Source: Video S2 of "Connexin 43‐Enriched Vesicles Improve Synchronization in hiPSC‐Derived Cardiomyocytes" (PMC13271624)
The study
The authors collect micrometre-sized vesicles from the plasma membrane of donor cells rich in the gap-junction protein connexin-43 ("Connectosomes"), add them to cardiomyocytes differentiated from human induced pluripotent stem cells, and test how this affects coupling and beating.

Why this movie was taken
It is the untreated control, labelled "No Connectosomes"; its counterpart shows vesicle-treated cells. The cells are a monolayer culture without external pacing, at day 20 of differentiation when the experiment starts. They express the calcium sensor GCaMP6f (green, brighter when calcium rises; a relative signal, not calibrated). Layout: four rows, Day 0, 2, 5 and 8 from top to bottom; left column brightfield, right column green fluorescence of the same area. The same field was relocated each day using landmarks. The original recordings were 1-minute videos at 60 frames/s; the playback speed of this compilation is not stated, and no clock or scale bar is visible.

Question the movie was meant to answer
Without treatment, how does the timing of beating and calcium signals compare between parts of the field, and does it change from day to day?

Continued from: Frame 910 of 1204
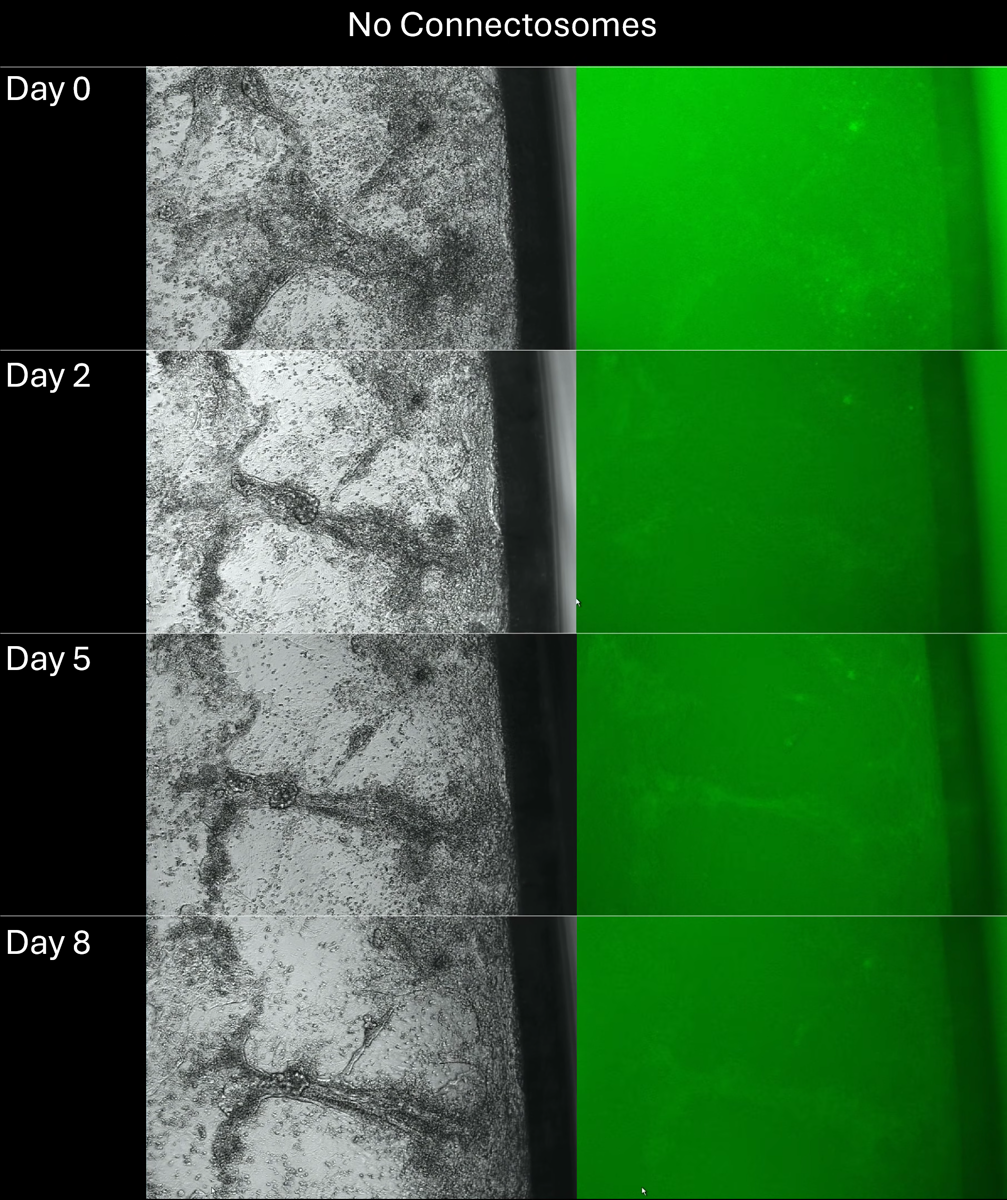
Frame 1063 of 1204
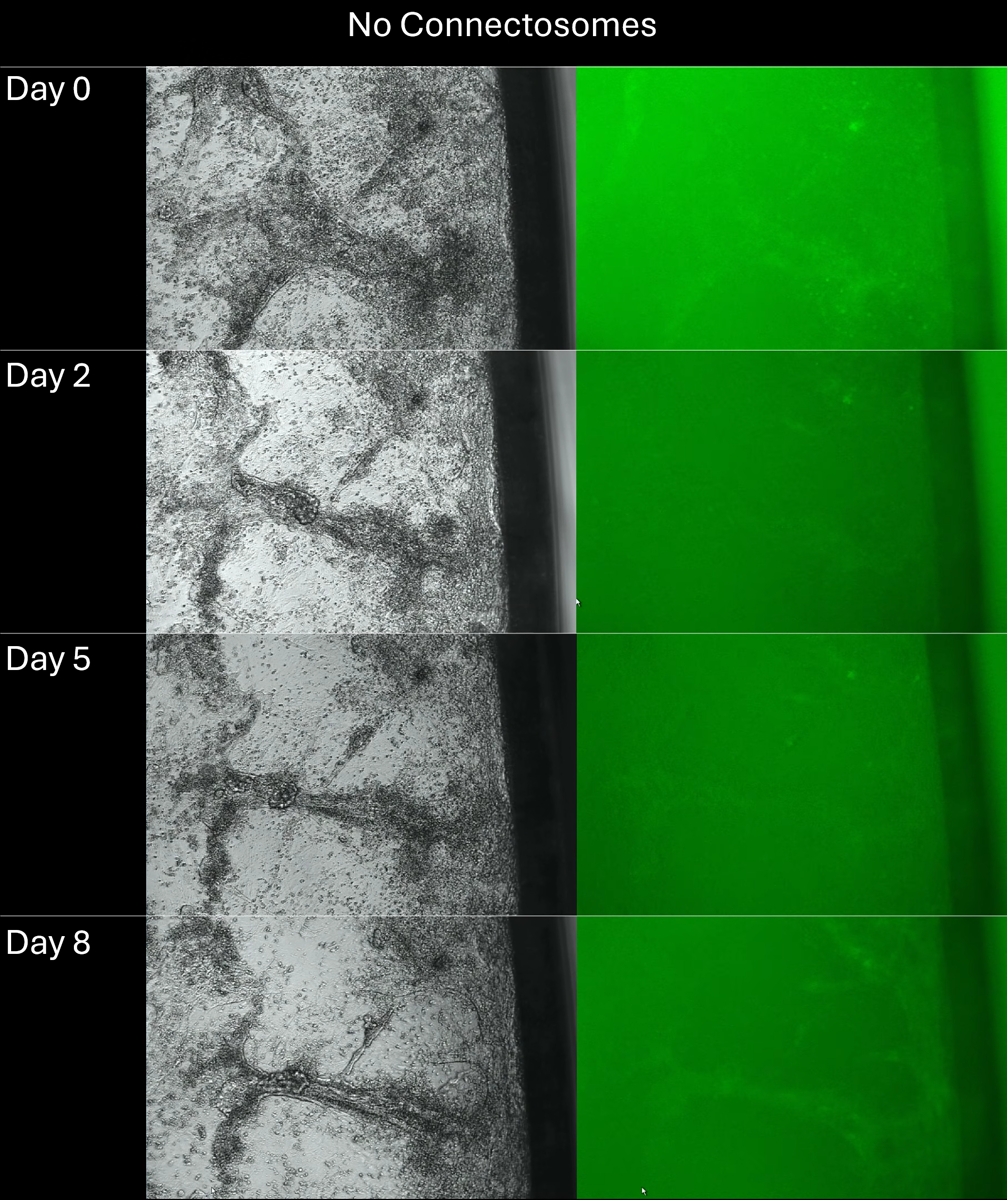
The Day 8 network runs its sequence again: from near-baseline calcium, the far cluster fires, and as it fades the cord, wall band and upper branches respond. One more answered beat at the same lag strengthens slow transmission over independent pacemakers. The upper branches and wall band rise about five frames before the cord, yet the cord dims first. The branches therefore do not stay bright because excitation reaches them late; their transient itself lasts longer, through longer release or slower clearance.

At Day 5 the distant patch leads two successive cord beats and goes dark while the cord is still bright. Between those beats the near-wall cells fire once with neither patch nor cord. This fits the established ratios, with the patch taking every second near-wall beat and the cord two of every three.

At Day 2, near-wall cells share two beats with the cord, the first weaker toward the cord's far end, then the upper ones fire once alone. Two answered beats followed by a failed one suggests intermittent block. The Day 0 tract fires, recovers, then fires again, while the strands far from the wall fire twice with different timing relative to it, so these regions look independently paced.

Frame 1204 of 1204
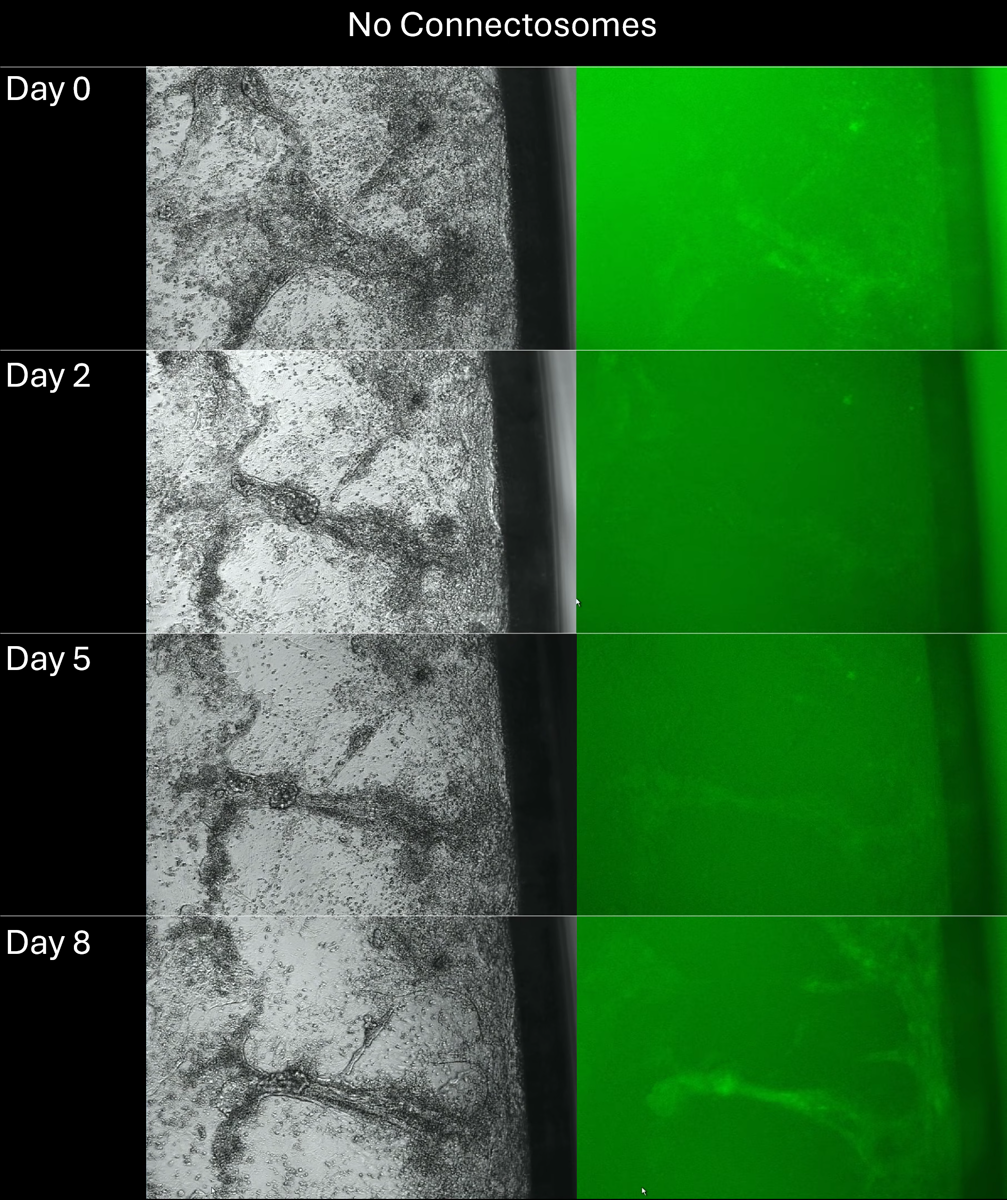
The untreated Day 8 network closes with one more answered beat: after a quiet pause the far cluster fires, and as its calcium falls the wall band, upper branches and cord rise. This cluster beat came early, after about 194 frames instead of about 215, and the network's beat came early by almost the same amount. All six cluster beats have drawn a response after about 40 frames, so the two are almost certainly linked, by slow transmission across a weak link or by a shared driver outside the field. Brightfield shows cluster, branches and cord contracting in the same order.

At Day 5 the cord and near-wall cells fire together twice, and between those beats the near-wall cells and distant patch fire while the cord stays dark. The cord has thus answered two of every three near-wall beats throughout. At Day 2 the near-wall cells and cord share a full beat, with strands far from the wall firing before and after it. At Day 0 the far strands fire between the tract's two beats.

Without treatment, then, neighbouring cells share beats while separate regions still beat out of step through Day 8. Days 5 and 8 follow fixed patterns rather than disorder, but one short recording per day cannot establish a trend.

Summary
This untreated human cardiomyocyte network generates its own beats, spreads them locally through the cells' existing junctions, and resets by clearing calcium. GCaMP6f reports each transient. Without a clock, I give times in frames, and each day is a separate recording.

Broad cell tracts at Day 0 have become narrower cords by Day 2, and these largely persist to Day 8. The Day 0 tract fires nine times, while strands far from the wall keep a different rhythm. At Day 2, upper near-wall cells fire 16 times and the cord joins ten of those beats. At Day 5, near-wall cells fire about every 53 frames; the cord answers two of every three beats, with growing delay before each dropped one, and a distant patch fires with every second one.

At Day 8, a far cluster fires first; about 40 frames later the upper branches and wall band rise, then the cord. All six beats follow this order. Slow transmission across a weak link probably explains it, though a shared driver outside the field remains possible.

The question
Untreated regions do not all beat together on any day. At Day 8 the cord, wall band and branches share beats, but the cluster leads them by about a fifth of a cycle. At Day 5, near-wall cells fire without the cord (163, 325, 484), and the patch joins them at 163 and 484. At Day 2, near-wall cells fire alone (163, 577, 814).

The pattern does change between recordings: unrelated rhythms at Day 0, intermittent sharing at Day 2, a repeating ratio at Day 5 and a fixed delayed order at Day 8. No day shows field-wide synchrony. One short recording per day and unknown playback speed prevent converting delays to seconds or establishing a trend.

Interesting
1. The Day 8 lag stays at 38 to 43 frames while the beat interval varies from about 194 to 218, so cluster and network are almost certainly linked. The first responders are the upper branches and wall band, not the cord's far end, so the route probably runs outside the field. A few cells charging a larger tissue could cause the delay; stretch is an alternative. Wider voltage imaging, pacing the cluster and blocking contraction with blebbistatin would separate these.

2. The Day 5 cord's grouped beating resembles 3:2 Wenckebach block. In patterned human stem cell-derived atrial-like cardiomyocytes, fast pacing through a narrow isthmus gave conduction delay and 2:1 block (PMC6610482), so narrow cord geometry could contribute here, as could few junctions. I am confident of the pattern, not the cause. Pacing the near-wall cells at slower rates should restore one-to-one conduction if incomplete recovery is responsible.

3. At Day 8, the dense limb running from the cord's far end stays dark when the cord fires, yet a tiny spot within it fires alone (52, 241, 709, 931). That spot therefore contains active, reporter-positive cells that do not follow the cord; the rest may be non-cardiomyocytes or lack reporter. Staining for troponin, vimentin, connexin-43 and GCaMP, plus local pacing, would distinguish these.

